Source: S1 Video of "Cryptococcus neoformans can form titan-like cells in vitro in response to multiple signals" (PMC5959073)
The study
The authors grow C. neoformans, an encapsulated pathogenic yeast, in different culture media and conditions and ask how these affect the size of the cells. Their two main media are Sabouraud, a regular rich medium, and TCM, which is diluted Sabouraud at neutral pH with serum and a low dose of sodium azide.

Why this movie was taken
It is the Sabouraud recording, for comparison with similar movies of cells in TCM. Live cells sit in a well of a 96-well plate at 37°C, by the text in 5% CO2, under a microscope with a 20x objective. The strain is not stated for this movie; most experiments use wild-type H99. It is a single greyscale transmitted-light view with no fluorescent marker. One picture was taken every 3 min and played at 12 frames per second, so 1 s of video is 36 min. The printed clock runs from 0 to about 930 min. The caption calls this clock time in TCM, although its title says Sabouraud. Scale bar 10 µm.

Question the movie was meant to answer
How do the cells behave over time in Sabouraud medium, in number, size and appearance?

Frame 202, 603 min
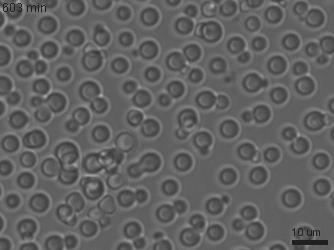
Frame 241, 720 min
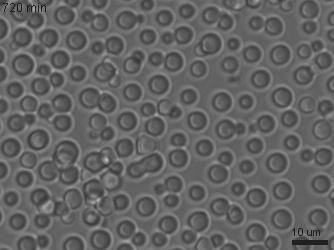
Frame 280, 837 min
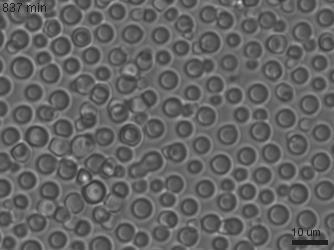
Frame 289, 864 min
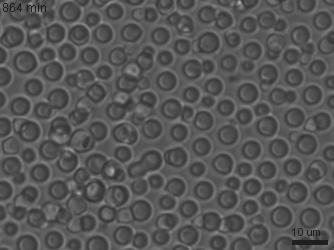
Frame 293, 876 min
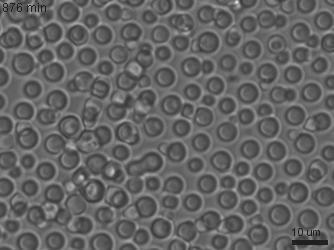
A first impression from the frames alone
A mother and daughter stay joined by a waist that broadens instead of pinching, for more than 6 h. A round cell becomes a teardrop by about 546 min and a two-lobed dumbbell by about 600 min. It then stays about 10.4-11 µm long to the end, with a waist of about 3.4-4 µm. Neighbours bud and release daughters in roughly 1-2.5 h. The bud grows as one continuous taper, so the neck seems wide from the start, which suggests a poorly restricted bud site or septin collar rather than only late failure of separation. Neither lobe shows a clear new bud, so the cell may also have left the cycle. Wide-necked buds at 37°C are known at low frequency, but their long-term fate is less obvious, and this cell stalls without lysing or becoming a giant.

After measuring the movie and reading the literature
A wide-waisted yeast pair that may bud again
In one yeast cell of this film (1 of 1 such cells found) the bud grew through an unusually wide opening that widened instead of closing and stayed open-looking for almost six hours, and the joined pair may not have stalled, because a small body that is probably a new bud later grew beside its smaller half.

This is a report on one cell in one movie, with no septin, nuclear or wall marker, so any mechanism is untested.

In a budding yeast the neck between mother and bud is narrow from the start and closes at division. One cell in this Sabouraud film breaks that rule, and this part holds up. The cell drifts in at about 399 min, round, and grows without a visible bud until about 530 min. It becomes a teardrop and, by 575-585 min, a dumbbell. It stood alone while this happened, so it is not two cells that met.

The waist widens. At a fixed threshold it goes from 3.0 um at 579-594 min to about 3.9 um after about 750 min, a gain of roughly three pixels, while the mother lobe in the same images changes from 5.5 to 5.8 um. The waist stays 6 um from the mother's end, so growth was in the daughter lobe and waist. The pair is still joined at 930 min, about 345 min after the dumbbell formed.

The suggestion that the cell stalled or left the cycle is doubtful. At 768 min a small body appears on the outer side of the daughter lobe and enlarges from 1.3 to 4.8 um. When the dumbbell is jostled through some 40 degrees, it travels with the daughter lobe while a neighbouring cell slides past. I read it as a new bud, at about 75%. Against that, it first shows during a jostle, its position relative to the lobe drifts, an automatic tracker could not follow it, and a gap is visible in the last frames. It may be a separate small cell rolling out from underneath.

A neck that is wide at its first visible stage suits a poorly restricted bud site better than late failure of separation, but this is inference. Averaged images show no dark line at the waist; a dark band does develop 1.5-2 um to the mother's side, probably an internal organelle, so a septum is not excluded.

Five other flagged places in the field were overlapping ordinary cells; the screen itself could not separate the dumbbell from overlaps. Sampled frames of four companion films showed no other example but could hardly test persistence. The passages and three figures opened in the source paper do not show it. Wild-type cells at 37 degrees C are known to show 2.8% aberrant buds, a class including wide necks (PMC3738472), and rebudding with an unseparated daughter is known under fluconazole (PMC5471349). What remains is one filmed fate: persistence, and probably rebudding.

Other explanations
1. Two touching or overlapping cells: under 3%. The bud grows out of one isolated round cell frame by frame.
2. Focus or threshold artefact producing the widening: about 5%. Mother lobe changes 5%, waist 30%, at two fixed thresholds. Crowding halos corrupt some late contours.
3. Permanent arrest or exit from the cycle (first reader's suggestion): about 20%. For: size plateau after about 760 min, and about 170 min without a bud after the dumbbell formed. Against: the enlarging object from 768 min. The plateau coincides with crowding, so it is weak evidence.
4. The small object is a separate cell rolling out from below: about 25%. For: first seen during a jostle, offset drift, late gap. Against: steady enlargement over about 160 min and swinging with the dumbbell.
5. Late failure of separation after otherwise normal cytokinesis: about 10%. Against: neck about 3 um at the earliest measurable stage. A septum across a wide neck without separation remains possible.
6. Start of pseudohyphal or titan-like growth: under 5%. One cell, no chain, large lobe 5.8 um.
7. A pre-existing mutant or polyploid cell: not testable; the cell came from outside the field.

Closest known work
PMC3738472 (opened by keyword): nearest. Wild-type C. neoformans after 4 h at 37 degrees C had 2.8% morphologically aberrant buds, a class that includes wide necks, versus 42.9% in ras1 mutants. Same: wide-necked buds in wild type at 37 degrees C. Different: fixed time points, wide necks pooled with other shapes, no single-cell fate. Left as new: only the filmed fate of one such cell.
PMC5471349 (opened by keyword): under fluconazole, cells with an unseparated first daughter make a new bud later (by 135 min and after 184 min in two examples); cdc3 and cdc12 mutants show cytokinesis defects under drug. Same: rebudding while joined. Different: drug present, and the ring constricts with signs of a septum.
PMC11908158 (opened, abstract-length text, no match). Abstracts only: PMC7735571, PMC11651612, PMC13732481 (septins sit at the neck; Cdc3 and Cdc12 needed at 37 degrees C), PMC9708076 (RAM pathway, CO2 and heat tolerance).

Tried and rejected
Ray-casting circle fit failed once the cell was non-round or crowded; replaced by contours checked by eye. Automatic search for the new bud locked on to gaps and gave unstable angles; replaced by segmented remnants and hand-seeded centroids with one neighbour as control, a weaker test. Waist/small-lobe ratio does not separate the dumbbell from other objects (own median 0.79; others' 95th percentile 0.88, because overlapping cells merge), so uniqueness rests on inspection of five places, not on the screen. Septum search: no dark line at the waist, but a dark band 1.5-2 um away on the mother side is unexplained. Neighbours' 1-2.5 h bud cycles were not re-measured.

